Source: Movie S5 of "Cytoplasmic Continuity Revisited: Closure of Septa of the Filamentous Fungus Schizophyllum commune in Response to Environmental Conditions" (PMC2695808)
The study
Hyphae of this basidiomycete are divided into compartments by cross-walls (septa) that have a central pore. The authors break single compartments of living hyphae with a laser and film what happens in the neighbouring compartment, to learn the state of the septal pore under different conditions.

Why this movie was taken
It is one of six example movies of this laser test. It shows transmitted-light microscopy on a PALM laser system, in one panel, with no fluorescent marker; the blue tint is not a stain reporting anything. The paper says compartments were cut within 30 µm of the septum. The coloured squares, circle and dark blue dot are software overlays; the paper's related figure uses dots for the laser position. No septum is labelled in the frames. The strain is 4-8; the medium, treatment and septum number are not given for this movie. Scale bar 30 µm. No clock is printed and the frame interval is not stated.

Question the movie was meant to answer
When one compartment is broken by the laser, what happens to the contents of the adjacent compartment, and over what time?

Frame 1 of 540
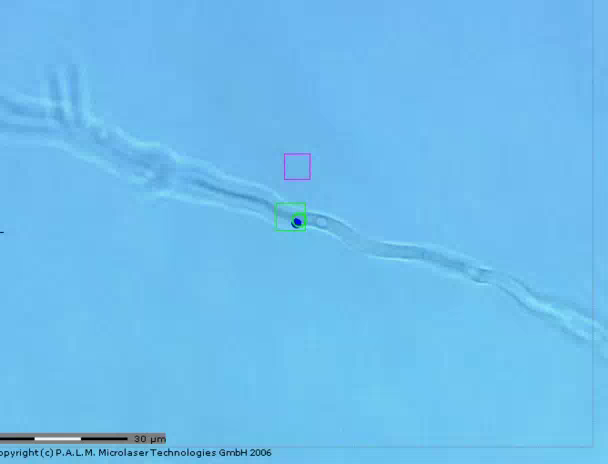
This hypha of *Schizophyllum commune* is a walled tube of cytoplasm held under turgor, its plasma membrane pressed against a chitin-glucan wall. Cross-walls divide it into compartments, but in basidiomycetes each septum is known to have a central pore within a barrel-shaped swelling (the dolipore), flanked by perforated membrane caps. An open pore lets cytoplasm and organelles pass between neighbours, and it also makes damage dangerous: puncturing one compartment drops its pressure to that of the medium, so its still-pressurised neighbour should push its contents through the pore. A plugged pore would hold them back. The laser cut therefore tests whether the pore is open, and if so, whether and how quickly it closes.

At this moment the hypha appears intact. Its outline is continuous, the cytoplasm fills the tube as a smooth grey column, and no material lies outside the wall near the laser marker. A round, clear body beside the marker is probably a vacuole, and it could serve as a natural tracer of flow. Toward the branched, out-of-focus end the hypha continues without visible collapse. A faint transverse line farther along the thin stretch, away from the branches, might be a septum, but this single unlabelled frame cannot establish that or the pore's state.

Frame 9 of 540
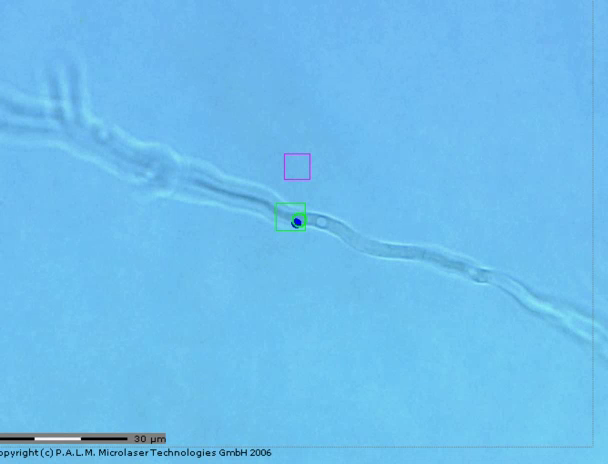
The hypha is still in its resting, uncut state: its contents hold position, with no sign that either side has lost pressure. The probable vacuole beside the laser marker stays round and in the same place, and so does the second clear body farther along, where the grey cytoplasm gives way to a paler stretch. A breach draining through an open pore should sweep such bodies toward the wound, but neither shifts, the tube keeps its width, and nothing spills outside the wall.

This stillness gives a baseline: there is no fast bulk streaming here before injury, so any later rush of contents could be attributed to the cut. It does not tell us whether the pore is open, because neighbours at equal turgor would show little net flow through an open pore too. The slightly crisper cytoplasm reflects image compression settling, not a change in the cell.

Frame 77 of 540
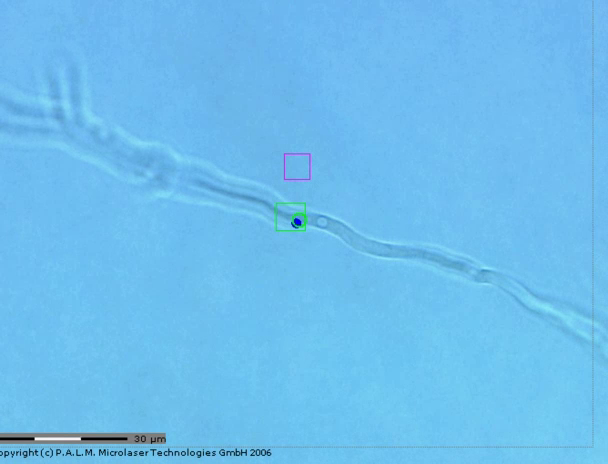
The hypha stays at rest and uncut: over some 68 more frames neither compartment shows a loss of turgor. The probable vacuole beside the laser marker stays round and essentially in place, the grey cytoplasm still fills the tube on its far side, the hypha keeps its width, and nothing escapes through the wall. The second clear body, farther from the branches, becomes harder to make out but does not travel toward the marker. Its fading fits a slight change in focus or compression better than flow.

The longer baseline strengthens the earlier reading that pressure is balanced along this stretch, with no visible bulk streaming. The cytoplasm is probably not motionless, since small organelles could move along the cytoskeleton below what this contrast resolves. Pore state remains untested, because an open pore between equally pressurised neighbours and a plugged one would look alike until one side is breached.

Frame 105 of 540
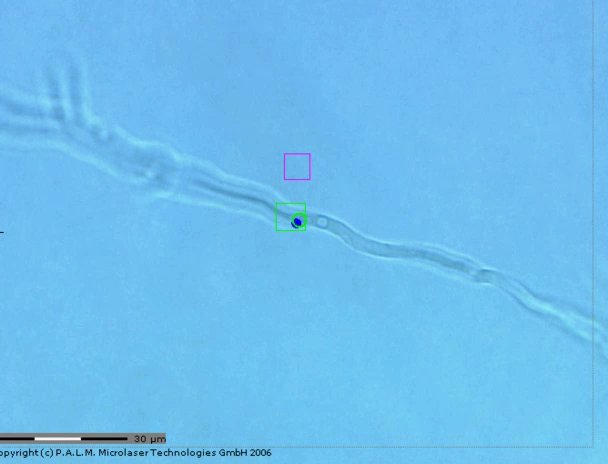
The hypha remains intact and pressurised, with no visible response to report over these 28 frames. The probable vacuole keeps its distance from the laser marker, the cytoplasm fills the tube on its far side, and the walls hold their spacing with no material outside them. The vacuole's slightly squarer outline is within compression error, so it is not evidence of deformation by flow.

A breach of either compartment should have dropped its turgor to that of the medium. If the pore were open, the neighbour's contents would then have surged toward the wound. Neither the pressure loss nor the surge is seen, so the cut has most likely not yet been made, and this stillness should not be taken as a plugged pore holding contents back. The vacuole's steady position does make it a better tracer, since slow drift along this stretch also appears negligible before wounding.

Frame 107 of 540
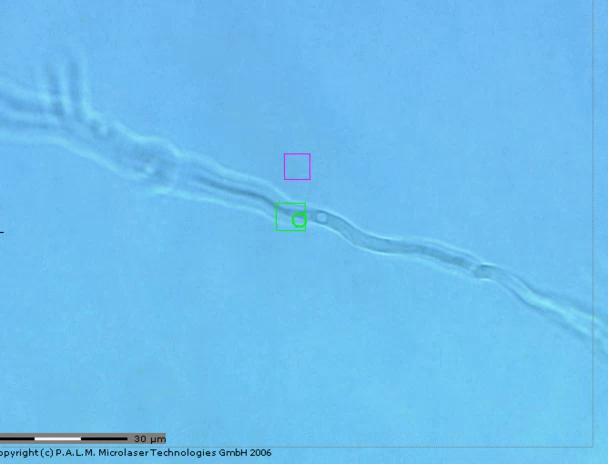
The hypha keeps its turgor and holds its contents in place, so there is still no sign of a breach, even though it jumps sideways. The probable vacuole, the grey cytoplasm around it and the bend farther from the branches all move together by roughly 1 µm across the hyphal axis in a single step, then stop. Escaping cytoplasm would instead carry the vacuole along the tube relative to the wall, and neither a change in its place within the tube nor a loss of hyphal width is visible. A small stage movement to realign the target is therefore the likeliest cause, though a mechanical jolt from the laser cannot be excluded.

The laser-position dot disappears at the same step. This may mean the cut was being set up or triggered, but the dot is software, and no material appears outside the wall. The pore is still untested, and later displacement of the vacuole should be measured against the hyphal wall rather than the fixed marker.

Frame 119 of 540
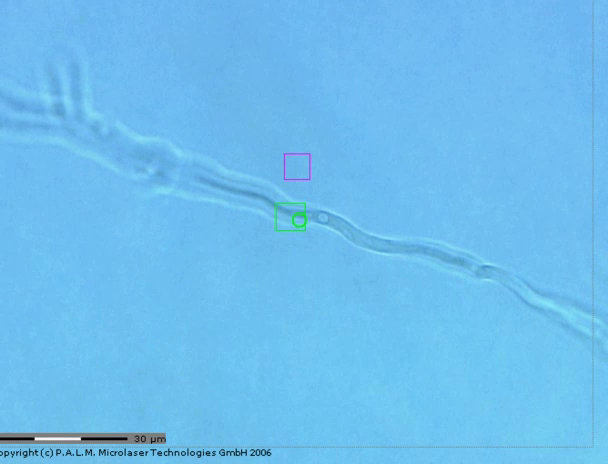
The hypha still holds its turgor and contents, and any cytoplasmic movement is barely detectable. The probable vacuole sits perhaps 0.3-0.4 µm farther from the laser marker, toward the thin stretch away from the branches, while the walls beside it have hardly moved. This slight creep is close to the limit set by compression and is far slower than the surge expected if a pressurised compartment were emptying through an open pore. If real, it could be ordinary organelle transport along the cytoskeleton or a very small pressure imbalance, and these frames cannot separate the two.

The vacuole looks rounder again, which supports reading its earlier squarish outline as compression. The grey cytoplasm keeps its extent, the tube does not narrow, and no material appears outside the wall. The sideways jump and the loss of the laser dot were therefore not followed by a visible breach, which favours a stage adjustment, and the septal pore probably remains untested.

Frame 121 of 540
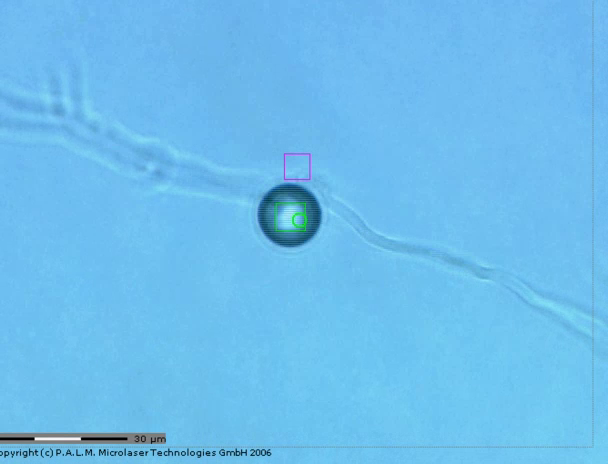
The laser has now delivered its energy to the hypha: within two frames a gas or vapour bubble about 13-14 µm across sits over the target. Focused laser pulses are known to vaporise water and cell material, so the bubble is a by-product of the cut rather than a cell structure. Its sudden appearance supports the earlier view that the compartment was still intact.

The hypha is pushed sideways, by roughly 3 µm just beyond the bubble on the thin side, and the dark line along its stretch toward the branches is lost, through emptying, bending or defocus. The wall has probably been breached, dropping turgor there. The bubble hides the wound and the probable vacuole beside it. Farther along the thin stretch the contents are already different: the second clear body is no longer in its old place, and a faint paler zone interrupts the grey cytoplasm about 8 µm nearer the wound. That could be the same body carried toward the breach, the first hint of flow, but the hypha shifted in the same step, so I cannot be sure it is the same body.

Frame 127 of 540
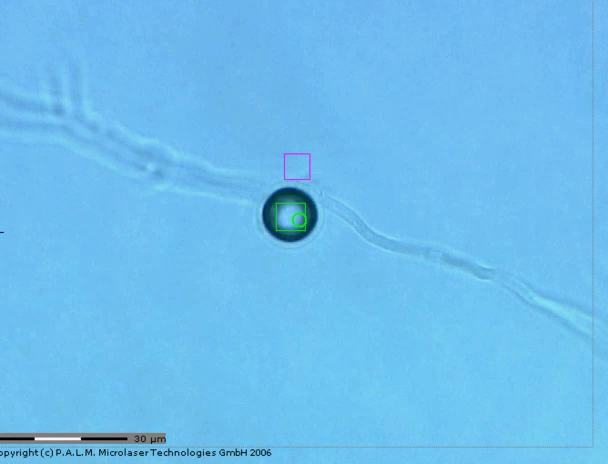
The cut hypha is settling after the pulse, and its contents have probably begun to shift. In the thin stretch away from the branches, the pale zone is now sharp and about 3 µm long, bounded by a thin dark spot on its wound side and by dense cytoplasm on its far side. This could be a vacuole or watery gap carried toward the breach and halted there, perhaps against a septum, but one step does not show its direction. Grey cytoplasm on the wound side of the spot is also paler than before the cut, as expected if the breached part is emptying. The tube has not collapsed.

The bubble shrinks from about 13-14 to 12 µm, as expected if vapour condenses and gas dissolves. Much of the faint irregular material beside it fades, leaving a small speck near the hypha, perhaps debris or damaged wall. A dark line is visible again toward the branches, so its earlier loss was at least partly defocus or distortion rather than proof of emptying.

All this appears in one step after several apparently repeated images, so its real speed cannot be read here.

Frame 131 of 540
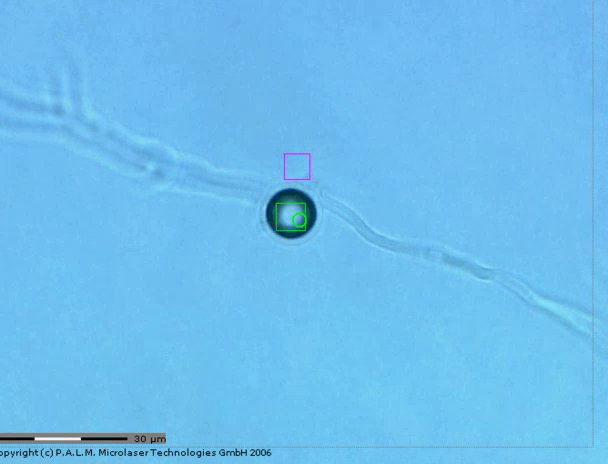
The wounded hypha holds most of its contents in place over this short step, with no surge toward the cut. In the thin stretch away from the branches, the pale gap and the dense cytoplasm beyond it stay where they were, and the tube keeps its width. A narrow pale strip does appear just on the wound side of the dark spot that borders the gap, where the cytoplasm had been grey. Clear fluid could be starting to pass the spot toward the breach. If the spot marks a septum, that would mean its pore is open, but the strip is small and the image changes only once in the interval, so this is a guess. The dense cytoplasm beyond still looks held back.

The bubble shrinks again, from about 12 to 11 µm, consistent with its gas dissolving. The hypha just beyond it curves slightly differently, probably because the wall is relaxing as the bubble retreats. The wound itself is still hidden, so leakage there cannot be seen.

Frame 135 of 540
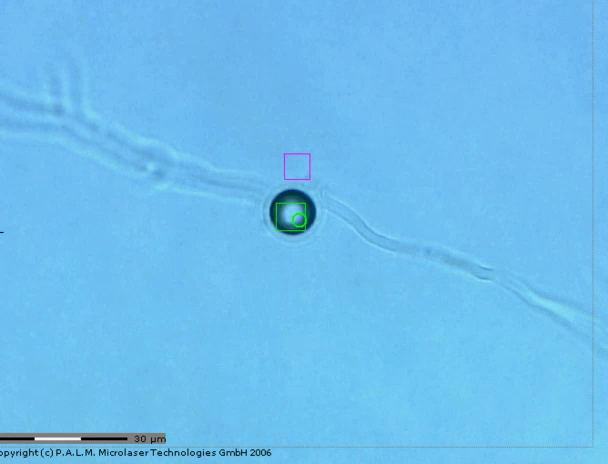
The wounded hypha is moving cytoplasm toward the cut in the thin stretch away from the branches. The pale gap beside the dark spot has filled with grey material, while the dense cytoplasm beyond it has become slightly paler. The simplest reading is that dense cytoplasm has advanced about 3 µm into the space the clear body occupied, pushed by the turgor of intact parts farther back. The clear body itself is no longer seen on that side, so it may have passed the spot or collapsed against it. The narrow pale strip on the wound side of the spot persists, which fits fluid passing. The spot has not moved and the tube keeps its width and course. This is a single step, so neither the route nor the speed of the clear body is shown.

The bubble shrinks from about 11 to 10 µm, and its edge nearest the hypha stays almost fixed while the far edge retreats, so it is probably clinging to the wall or wound as its gas dissolves. The wound stays hidden behind it.

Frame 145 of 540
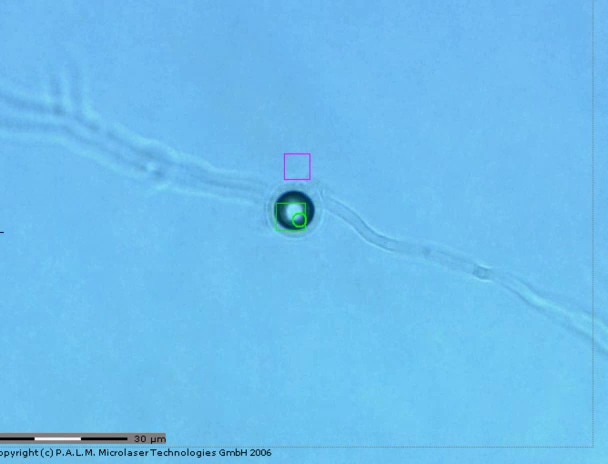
The wounded hypha now drives its contents toward the cut in a clear surge. In one step the dense cytoplasm that filled about 8-10 µm of the tube beyond the stationary dark spot is replaced by pale, watery contents, and the grey contrast there drops by more than half. On the wound side of the spot a pale front appears 2-3 µm away from it, then reaches about 8 µm away, nearer the cut. Pale fluid therefore advances toward the wound while the spot stays put, as expected if the spot is a septum with an open pore and its pressurised neighbour is emptying through it.

Farther out, about 40 µm from the wound, a ring-like clear body arrives where none was visible, then gives way to a compact dark block across the tube. These are probably a vacuole and a slug of denser cytoplasm, drawn from farther back in the hypha. The walls keep their contrast and spacing through these steps, so refocusing does not explain the change, and the tube empties without collapsing. The bubble shrinks to about 9 µm but still hides the wound.

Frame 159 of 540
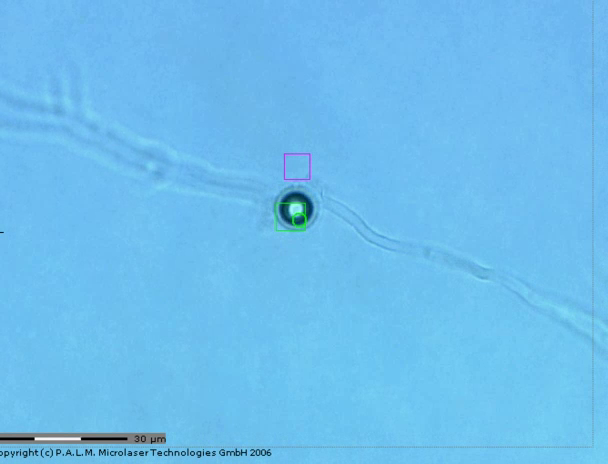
The hypha goes on emptying toward the cut, in pulses. The pale front on the wound side of the stationary spot advances about 2 µm more, to some 10 µm beyond the spot, carrying a thin dark rim like the edge of a vacuole, and then is lost as that part of the tube becomes uniformly pale. On the far side, the dark block about 40 µm from the wound creeps forward about 1-2 µm, and then dense cytoplasm spreads from it to within about 4 µm of the spot, displacing the pale fluid. Dense and watery contents thus follow one another down the tube toward the wound, which fits pressure-driven flow through an open septal pore at the spot better than material changing in place. The spot does not move, and the tube keeps its width.

The bubble shrinks from about 9 to 8 µm. Faint granular material shows on its branched side, possibly leaked cytoplasm or wall fragments, and a short line near the hypha on the thin side may be torn wall. The wound remains mostly hidden.

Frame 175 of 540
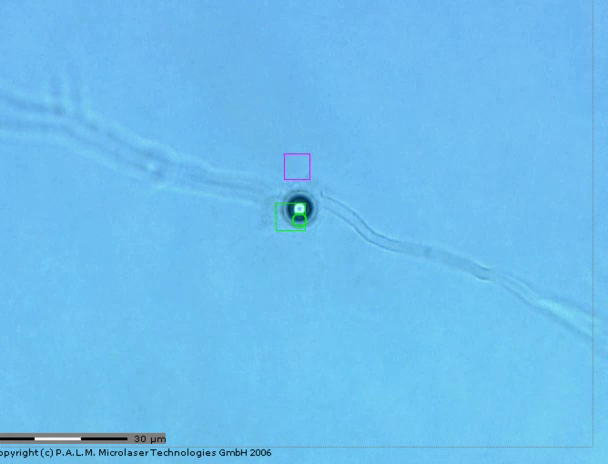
Dense cytoplasm now appears to pass the stationary spot into the opened part of the hypha. Grey contents still fill the tube beyond the spot, though they are a little paler. On the wound side, where the lumen had become pale, a grey front spreads away from the spot and reaches about 7 µm toward the cut. Cytoplasm appearing next to the spot and then advancing toward the wound has most likely come through it, so the spot is probably a septum and its pore is still open. The change is gradual, and this flow is slower than the earlier surge, either because the driving pressure has fallen or because the pore is narrowing. The frames cannot separate these, and part of the contrast could come from focus. The tube keeps its width.

The bubble shrinks steadily from about 8 to 6 µm as its gas dissolves. Its retreat uncovers more of the granular material on the branched side, which is probably spilled cytoplasm or wall fragments. The short line on the thin side now looks like a small hook at the end of the hyphal wall, supporting a torn edge, though the opening itself stays hidden.

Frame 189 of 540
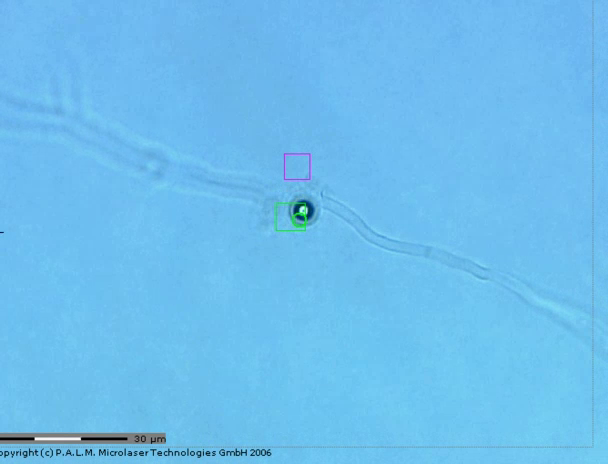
The hypha keeps losing dense cytoplasm from beyond the stationary spot, though slowly. The rear edge of the grey column there, which had reached about 41 µm from the wound, draws in to about 37-38 µm, leaving pale lumen behind it. Grey contents remain on the wound side of the spot. A column whose trailing end moves toward the wound while its leading end meets the spot is draining past it. The spot lies about 26-27 µm from the torn end, within the distance the authors used for cutting near a septum, so it is now the best septum candidate.

The retreating bubble also shows that the wound is probably a full break rather than a small puncture. As it shrinks from about 6 to 5 µm, it sits to one side of the hyphal axis. No continuous wall bridges the space between the blurred branched-side end and the hooked tip of wall on the thin side, only faint granular material, which spreads no further and is probably debris from the cut together with spilled cytoplasm.

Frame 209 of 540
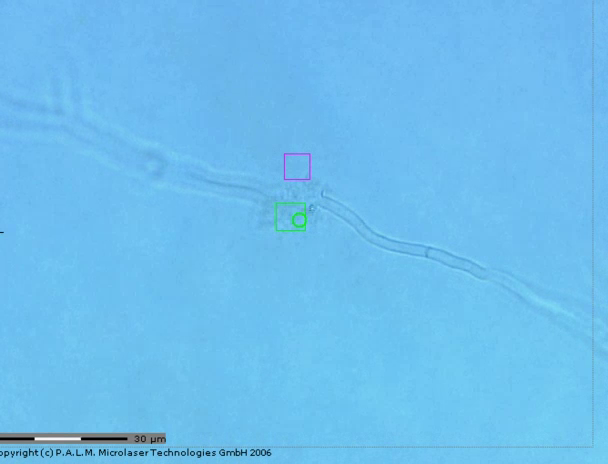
The neighbouring compartment has now lost the dense cytoplasm it held next to the septum. The stationary spot, about 26-27 µm from the torn end, resolves into a thin line across the whole tube, so it is very probably the septum. The last of the grey column beyond it fades, and the lumen on that side is now about as pale as that of the opened compartment. Both had been densely grey before the cut. Walls along the hypha sharpen over the same frames, so focus adds to the clarity, but it would not by itself give the two sides the same tone. The neighbour's wall keeps its width, so the compartment is not crushed as contents leave. It is probably refilled from farther back in the hypha or by water uptake.

The severed compartment lies open to the medium as the bubble shrinks from about 5 µm to nothing. On the thin side, one wall ends in the hook and the other stops beside a small refractile remnant where the bubble had clung. No wall bridges the gap to the branched side, which confirms a complete break. The loose granular material stays put.

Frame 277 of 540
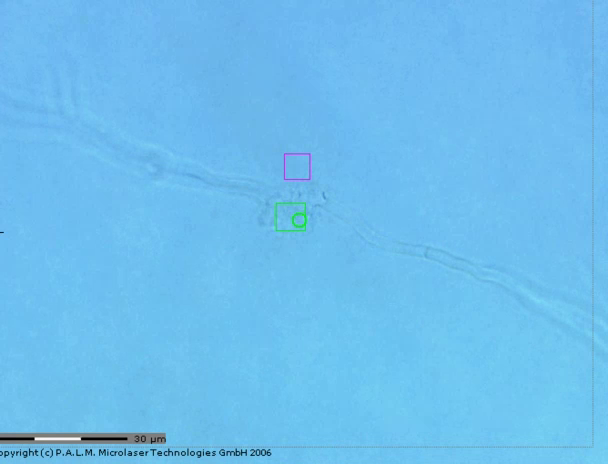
The severed hypha shows no bulk surge of contents now, and what changes most along it is focus, which limits what can be said about further emptying. The walls between the torn end and the probable septum fade gradually until they almost vanish, while the debris and the branched-side outline become clearer. Further draining of the opened compartment could also lower its contrast, but it would not sharpen structures elsewhere.

Beyond the septum the neighbour's lumen stays pale, so the dense cytoplasm it lost has not been restored. A very faint line across it seems to drift several micrometres toward the septum late in the interval, which would fit continued slow flow, but it is close to the noise. The probable septum fades too but keeps its place, and the tube beyond it does not narrow. A narrowing pore, a smaller pressure difference, or contents too uniform to trace could each explain why little movement is seen.

The clearer granular cloud spans about 14 µm around the break and stays put, as expected for spilled cytoplasm and wall fragments that no strong outflow is pushing. The small remnant beside the torn wall disappears early while the wall ends remain, so it was probably the last of the bubble.

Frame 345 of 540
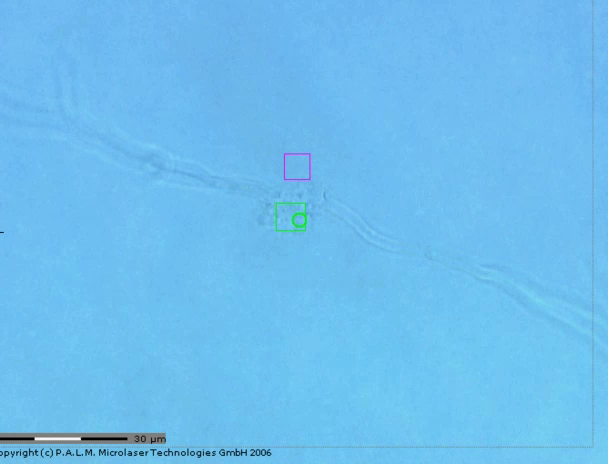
The severed hypha keeps its form, and its contents are still creeping toward the septum farther back. Some 19-20 µm beyond the septum, a body with a dark edge and a clear interior, probably a vacuole, moves about 3 µm toward the septum, while the walls beside it stay in place. It would be carried this way if the neighbour were still losing fluid through the pore, although transport along the cytoskeleton or rearrangement within the neighbour could also move it. The movement is much slower than the early surge.

The walls between the torn end and the probable septum return early in the interval, along the same course and at about the same spacing. The opened compartment's tube was therefore still there when it nearly vanished, and focus, not collapse, explains that fading. An emptied chitin-glucan wall can keep its shape, so this does not show how much cytoplasm remains inside.

As those walls return, the sharp cross-line at the probable septum gives way to a faint rounded outline at the same place, and the tube around it loses contrast too. This is more likely defocus than a septum opening or a plug forming, and the outline cannot be identified as the dolipore swelling. The debris around the break stays put.

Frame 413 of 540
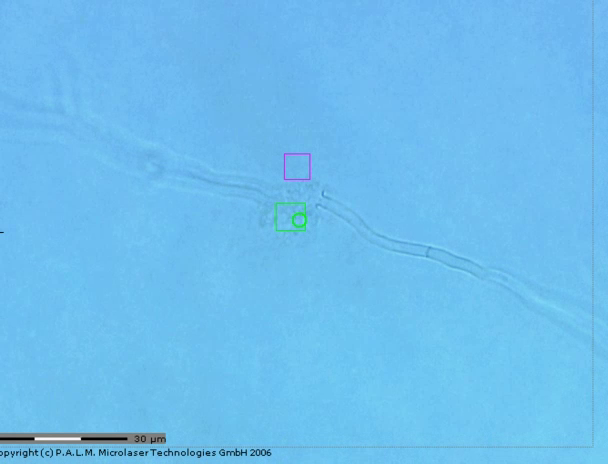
The cut hypha now shows its septum plainly, still spanning the tube about 26-27 µm from the tear, and something gives way against its intact side. A clear, rounded body about 4 µm long, probably a vacuole, comes into view pressed against the septum, filling the tube, and then vanishes in a single frame. The septum and walls stay equally sharp across that step, so refocusing does not explain it. The body either emptied through the pore or burst, and its passage across the septum is not seen. A vacuole pressed against the septum is what continuing flow toward an open pore would produce.

Both torn walls end freely, with an unobstructed mouth between them, and the lumen back to the septum is pale. The opened compartment has probably lost most of its cytoplasm, while its stiff wall keeps the tube open. Beyond the septum the neighbour keeps its width and is only slightly greyer, far paler than before the cut, so it has lost much of its dense contents too. The tube's steady width does not mean that its cytoplasm was retained. No plug is resolved at the pore.

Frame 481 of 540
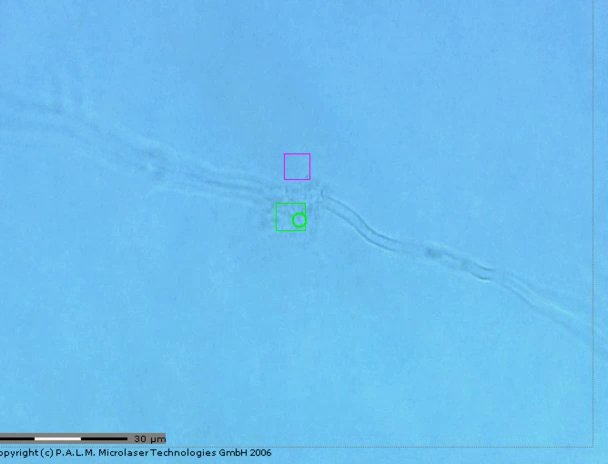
The neighbour is still pushing contents toward the septum, and now the flow visibly slows and stops. A clear body, probably a vacuole, slides toward the septum: its leading edge goes from about 10 µm to 3-4 µm away over some 50 frames, and its rear edge follows from about 13 to 8-9 µm. The granular cytoplasm ahead of it shortens and darkens. The septum and walls stay in place, so this is contents moving inside the tube. Part of that cytoplasm has probably been forced through the pore, and the rest has packed against the septum. The body then decelerates and comes to rest near the end of the interval.

What remains is a dark mass 3-4 µm long on the septum's intact side. The nearby walls soften over the same frames, so focus contributes to its look, but the mass is much longer than the blurred septum was earlier, and the material was seen closing in on it. A halt just as material packs against the septum suggests that the pore has become blocked, although the pore itself is not resolved and spent pressure could also stop the flow. Pale lumen persists on the wound side, so little or nothing dense emerges there now.

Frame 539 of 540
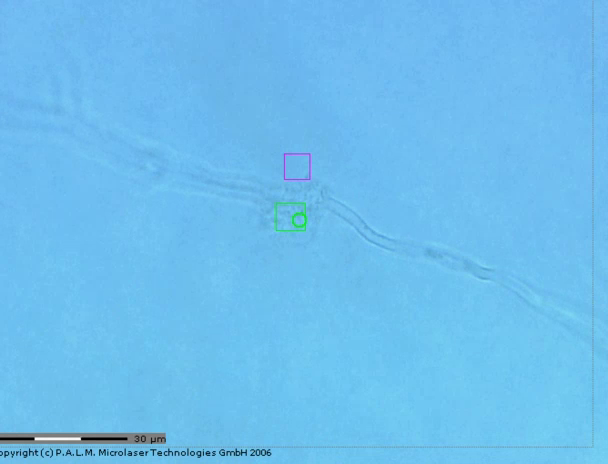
The hypha ends the movie with flow through the septum apparently stopped. The clear body that had slid up to the septum now stays 3-4 µm from it, and the dark mass packed between the two keeps its place and tone. Only the dark edge behind the clear body shifts, by about 1 µm, and it goes away from the septum, so nothing is being drawn toward the wound any longer. The lumen on the wound side stays pale. The debris at the break looks slightly grainier without spreading, while the nearby walls soften, so focus explains that better than fresh leakage.

This stillness follows visible flow, which argues that the pore was open when the compartment was cut and became sealed late, rather than being plugged beforehand. With an open pore, the neighbour and any compartments behind it should keep taking up water by osmosis and pushing contents out. Exhausted pressure is not excluded. In the mushroom-forming group of basidiomycetes, the septal pore cap, derived from the endoplasmic reticulum, is reported to block pores (PMC10023807). The packed dark mass could include such a plug or simply be cytoplasm held up behind it, since the pore is not resolved. Without a frame interval, no closing time in seconds can be given.

